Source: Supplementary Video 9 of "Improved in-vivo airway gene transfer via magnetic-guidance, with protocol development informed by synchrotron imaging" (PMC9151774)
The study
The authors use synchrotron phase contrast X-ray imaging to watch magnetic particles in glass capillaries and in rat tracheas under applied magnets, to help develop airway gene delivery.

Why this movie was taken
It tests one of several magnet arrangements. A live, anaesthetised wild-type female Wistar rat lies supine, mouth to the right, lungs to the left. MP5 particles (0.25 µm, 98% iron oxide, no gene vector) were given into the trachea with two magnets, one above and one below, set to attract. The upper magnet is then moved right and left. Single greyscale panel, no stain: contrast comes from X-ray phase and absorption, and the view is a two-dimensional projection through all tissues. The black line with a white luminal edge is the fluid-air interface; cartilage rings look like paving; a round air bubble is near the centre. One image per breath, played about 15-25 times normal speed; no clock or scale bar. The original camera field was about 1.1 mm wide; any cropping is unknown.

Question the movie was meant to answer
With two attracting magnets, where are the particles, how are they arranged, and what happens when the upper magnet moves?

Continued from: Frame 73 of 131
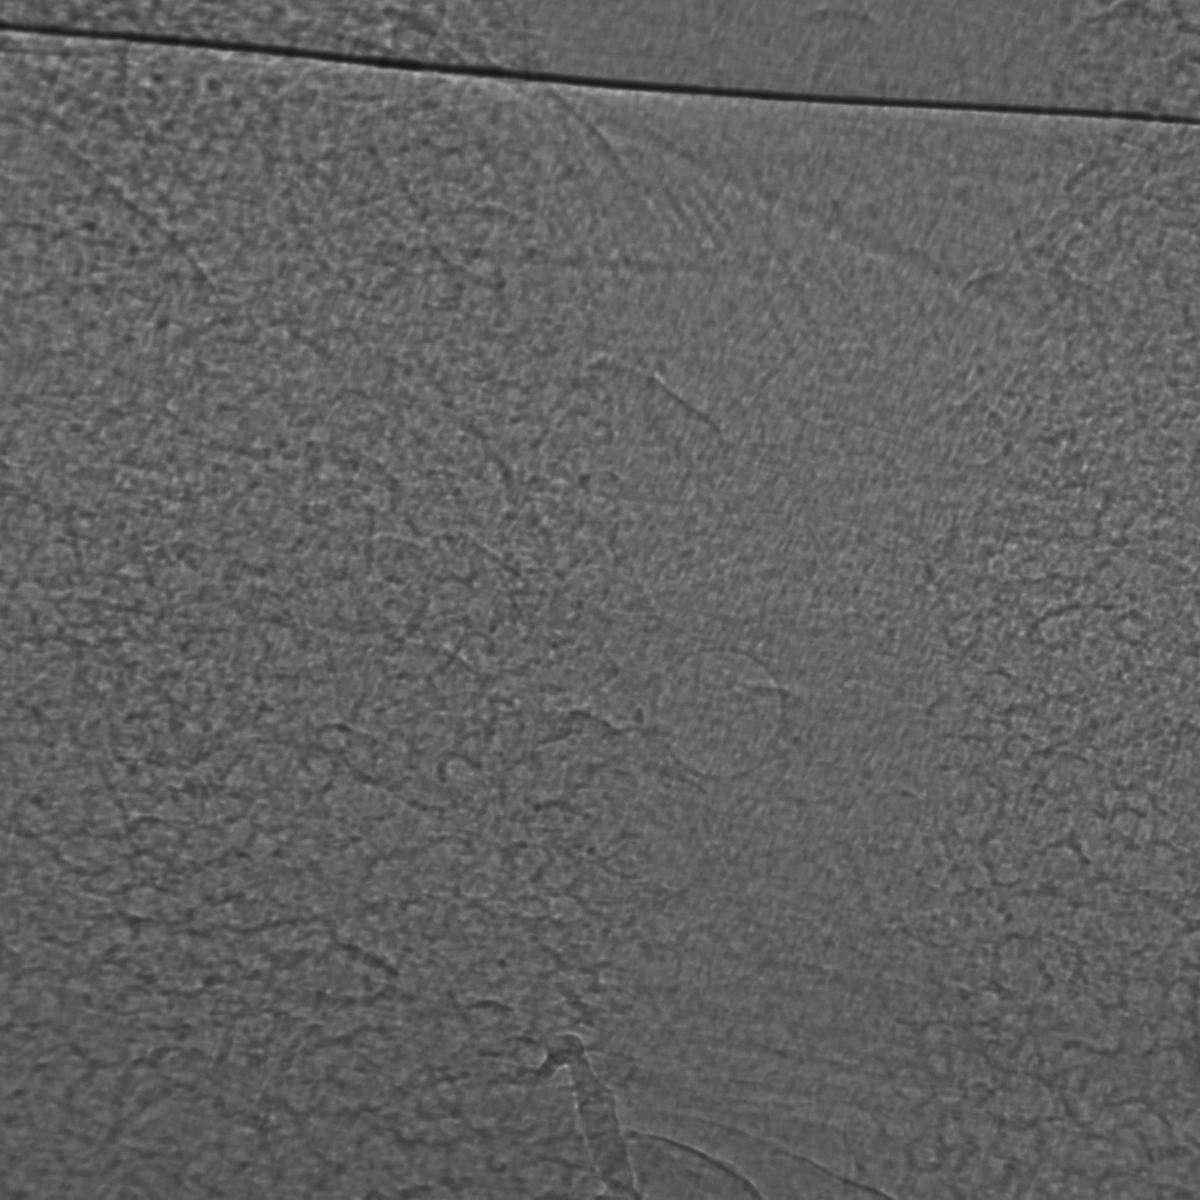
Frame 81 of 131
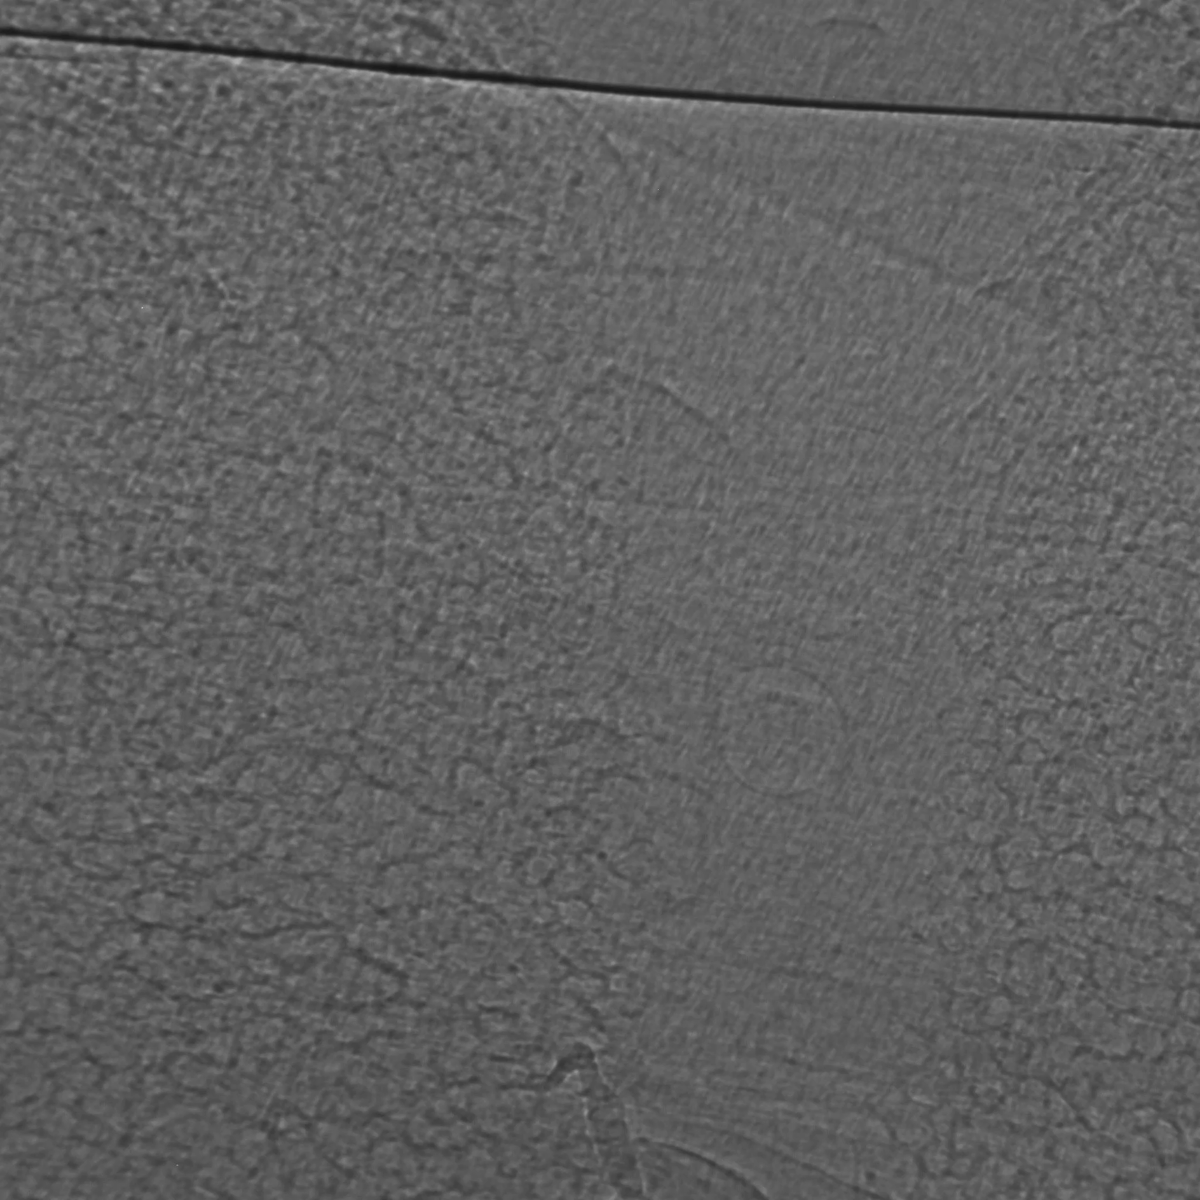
The particle strings turn back toward the mouth. They start to lose their lungward lean at about the second breath, pass upright about six breaths in, and now lean mouthward by some 12 degrees; the long fold beside them keeps its direction. The streaks that seem to fade beneath the ventral surface are these strings changing angle. The upper magnet has probably begun a second move toward the mouth.

The bubble turns round a few breaths after the strings. It stays put until about breath 77, then advances by almost half its diameter, mostly in the last three breaths, keeping about the same size. The oblique wall line, cartilage and dorsal structure shift mouthward only about a sixth as far, and the short wall line that met the bubble's mouth-side edge now lies well inside its outline, so the bubble slides over the wall.

For the third time, the bubble moves the way the strings' ventral ends swing, with a short delay. Strings dragging the bubble or its liquid is now the likeliest cause, although magnet movement pressing on the neck remains possible. Its slight dorsal sinking is shared in part by the wall.

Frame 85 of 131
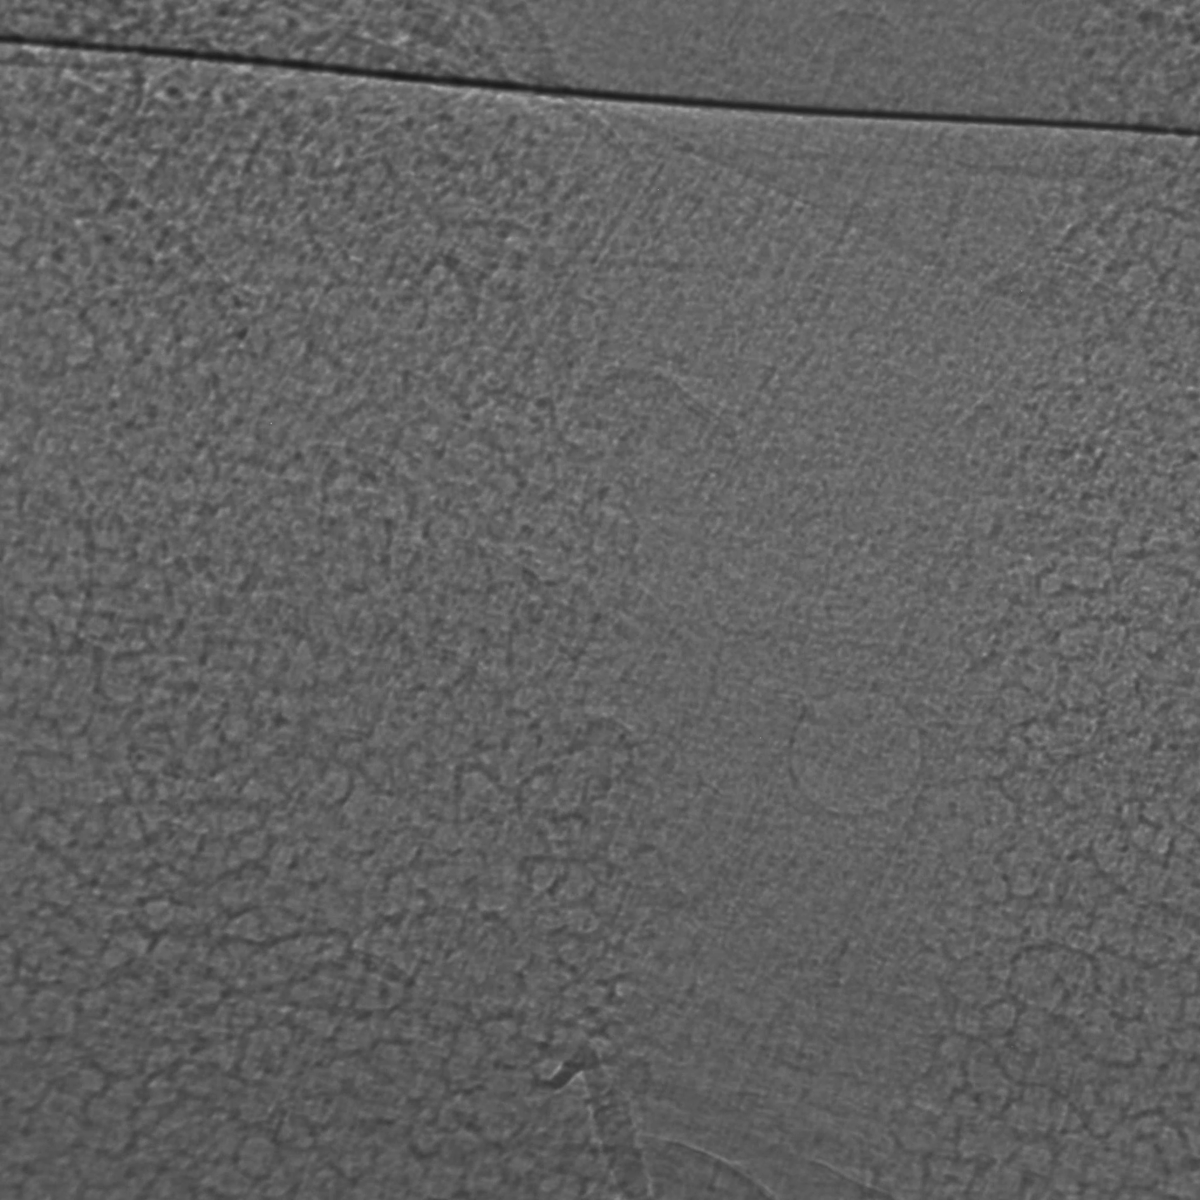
The particle strings keep swinging toward the mouth, from a lean of about 12 to 32 degrees in four breaths, and the bubble slides with them by a little over half its diameter. The oblique wall line, cartilage and dorsal structure shift far less along the airway, so most of this is movement over the tissue. The bubble has nearly regained its furthest mouthward position. Its fastest stretch, about 20 to 25 percent of its diameter in some breaths, comes while the strings are turning, which fits string-driven movement better than steady ciliary transport, although cilia would now push the same way.

The bubble also sinks dorsally, more than the ventral boundary and dorsal structure do. A small roll of the trachea could explain part of this and the changed cartilage paving, most marked in the last breath.

The strings are bold two breaths in and faint in the last image, where all fine texture weakens, so that fading is probably loss of image detail and not loss of particles. The air-fluid boundary stays smooth.

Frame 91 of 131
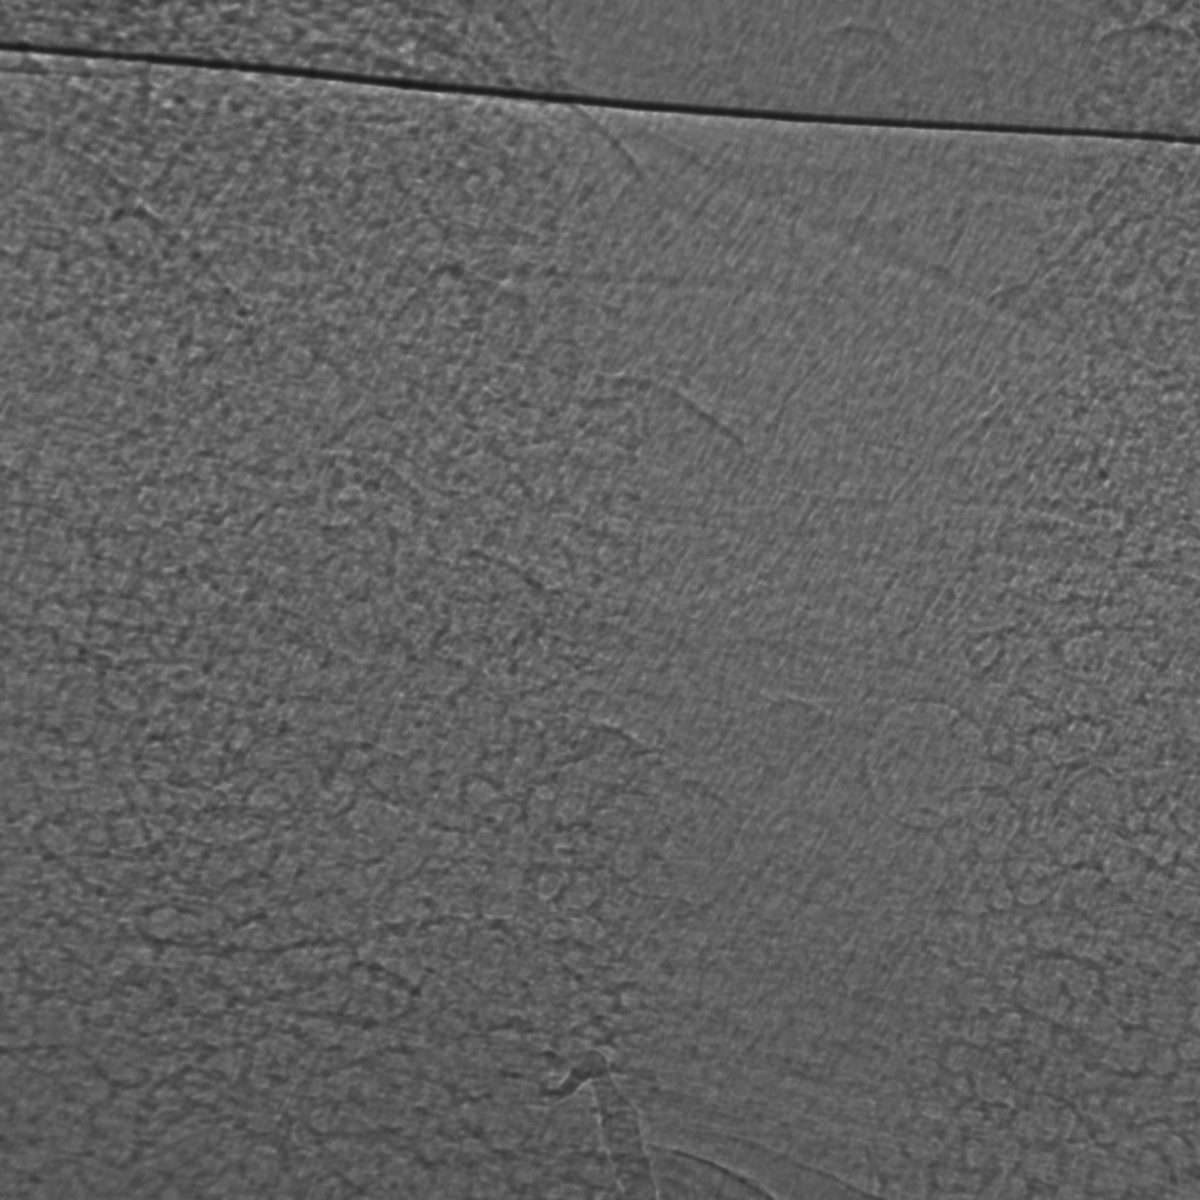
The particle strings finish their second swing toward the mouth, reaching a lean of about 40 degrees, the same as after the first. The fine oblique streaks that sharpen here just below the ventral surface include these strings, and their repeatable end angle suggests that the upper magnet has returned to the same mouthward position.

The bubble keeps sliding toward the mouth and has now passed its earlier furthest point. It advances by a little over half its diameter in six breaths, slowing toward the end as the strings stop turning, while the wall features shift mouthward by only about a tenth as much. The short wall line that met its lung-side edge during the first advance now lies clear behind it, and the bubble reaches the mouth-side ring. Because it has gone farther than last time for the same string angle, something besides the strings probably adds to the mouthward movement; ciliary transport is a candidate.

Part of the steep grain also appears in tissue ventral to the lumen, so not every streak is a string. The ventral boundary moves slightly dorsally but stays smooth.

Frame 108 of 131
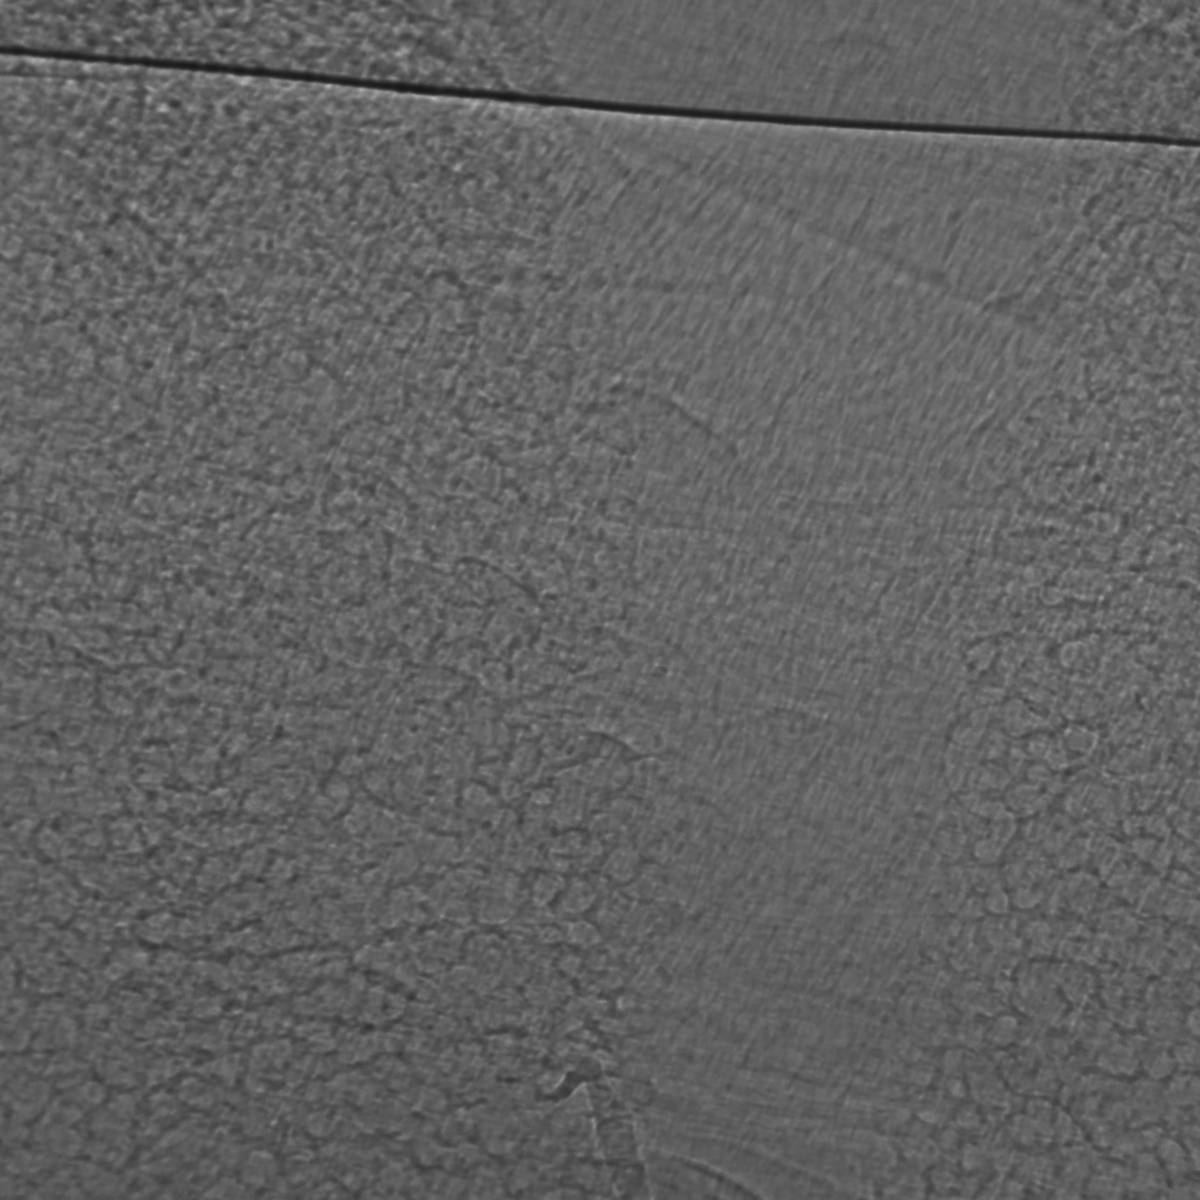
The particle strings hold a mouthward lean of about 40 degrees throughout these 17 breaths, so the field is probably steady. The bubble nevertheless continues toward the mouth, more slowly, by about 60 percent of its diameter, and comes to rest over the edge of the mouth-side cartilage ring at about breath 104. The wall shifts slightly lungward and dorsally, so this is sliding over the tissue. Movement that goes on while the strings stand still makes a ciliary contribution more plausible, though liquid still draining after the swing is possible. The rim is hard to follow among the lacunae, particularly around breaths 100 to 103.

The steep, parallel streaks look coarser at the end, nearly vanish partway through and return. The same coarsening and fading affects tissue ventral to the lumen, where no strings would be expected, so it probably reflects overlying tissue smeared by motion. The strings lie at a similar angle here and are partly masked by that grain, so changes in its strength do not mean that chains form or disperse. The ventral boundary stays smooth.

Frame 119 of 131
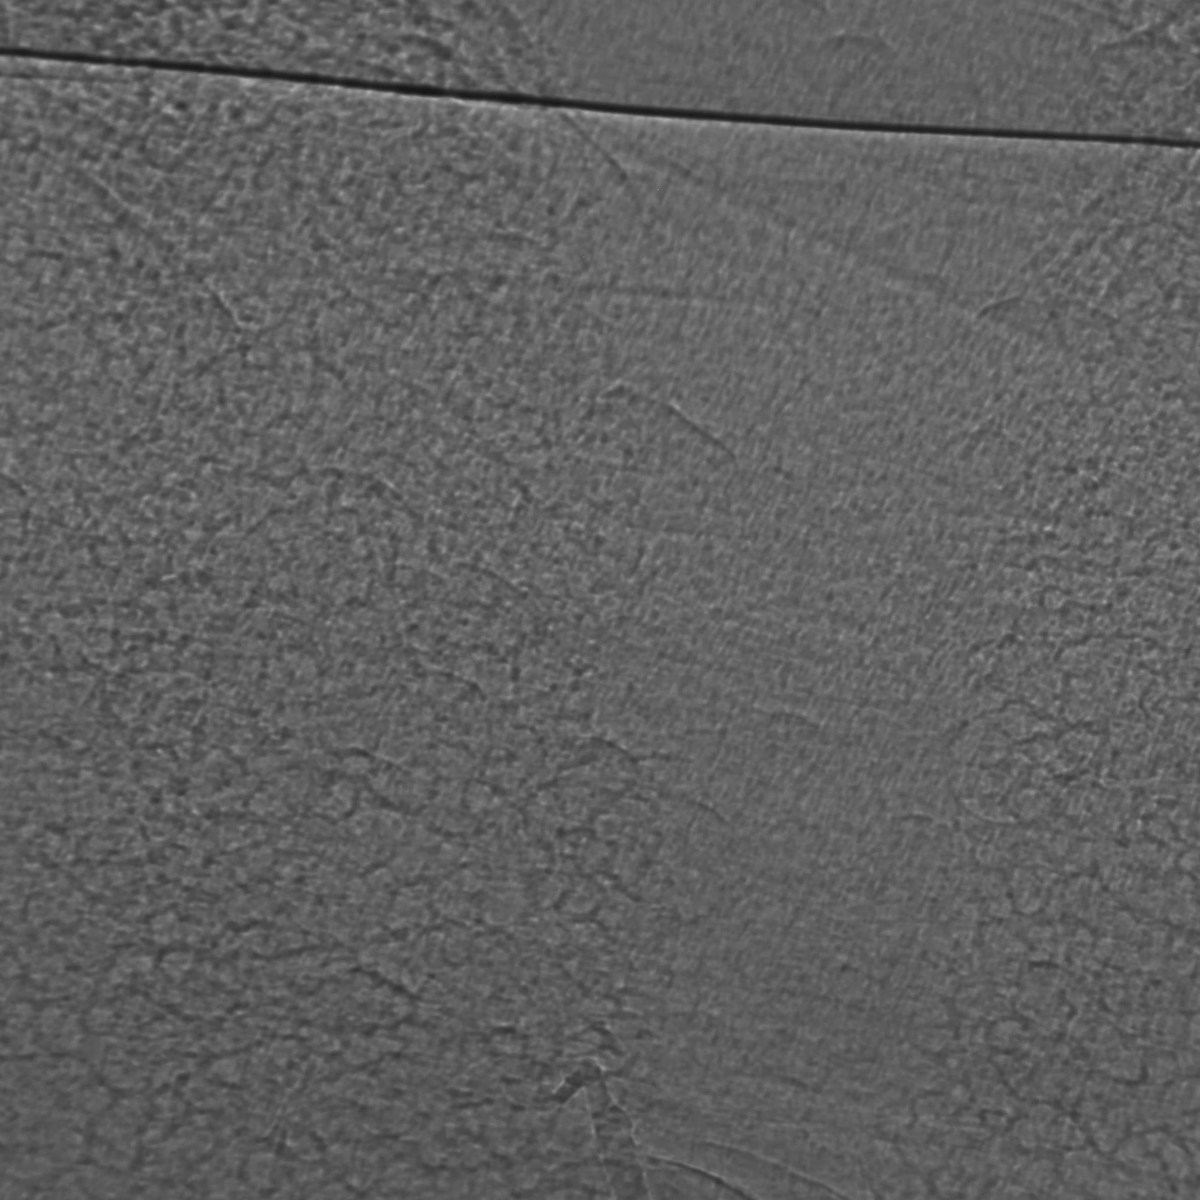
The particle strings keep their mouthward lean of about 40 degrees for the first four breaths or so, then ease to about 28 degrees, so the field has probably tilted slightly back toward upright. The steep coarse grain weakens within the first two breaths, but it weakens in tissue outside the airway as well. That argues for changing blur of overlying tissue, and not for dispersing chains.

The trachea makes a small excursion: its ventral boundary rises by about a twentieth of the bubble's diameter around breath 115, then returns by the end. This comes as the strings begin to ease, and could be the neck shifting as the magnet moves, but that is a guess.

Fine oblique lines over the lung-side ring sharpen early, fade and return at nearly the same sites, like folds or liquid edges on the wall. Its lacunae are less distinct, probably because the overlapping walls project differently.

The bubble's rim stays faint against the mouth-side cartilage, but its outline barely moves, so transport has paused here. A change of lean of only about 12 degrees may be too small to drive it.

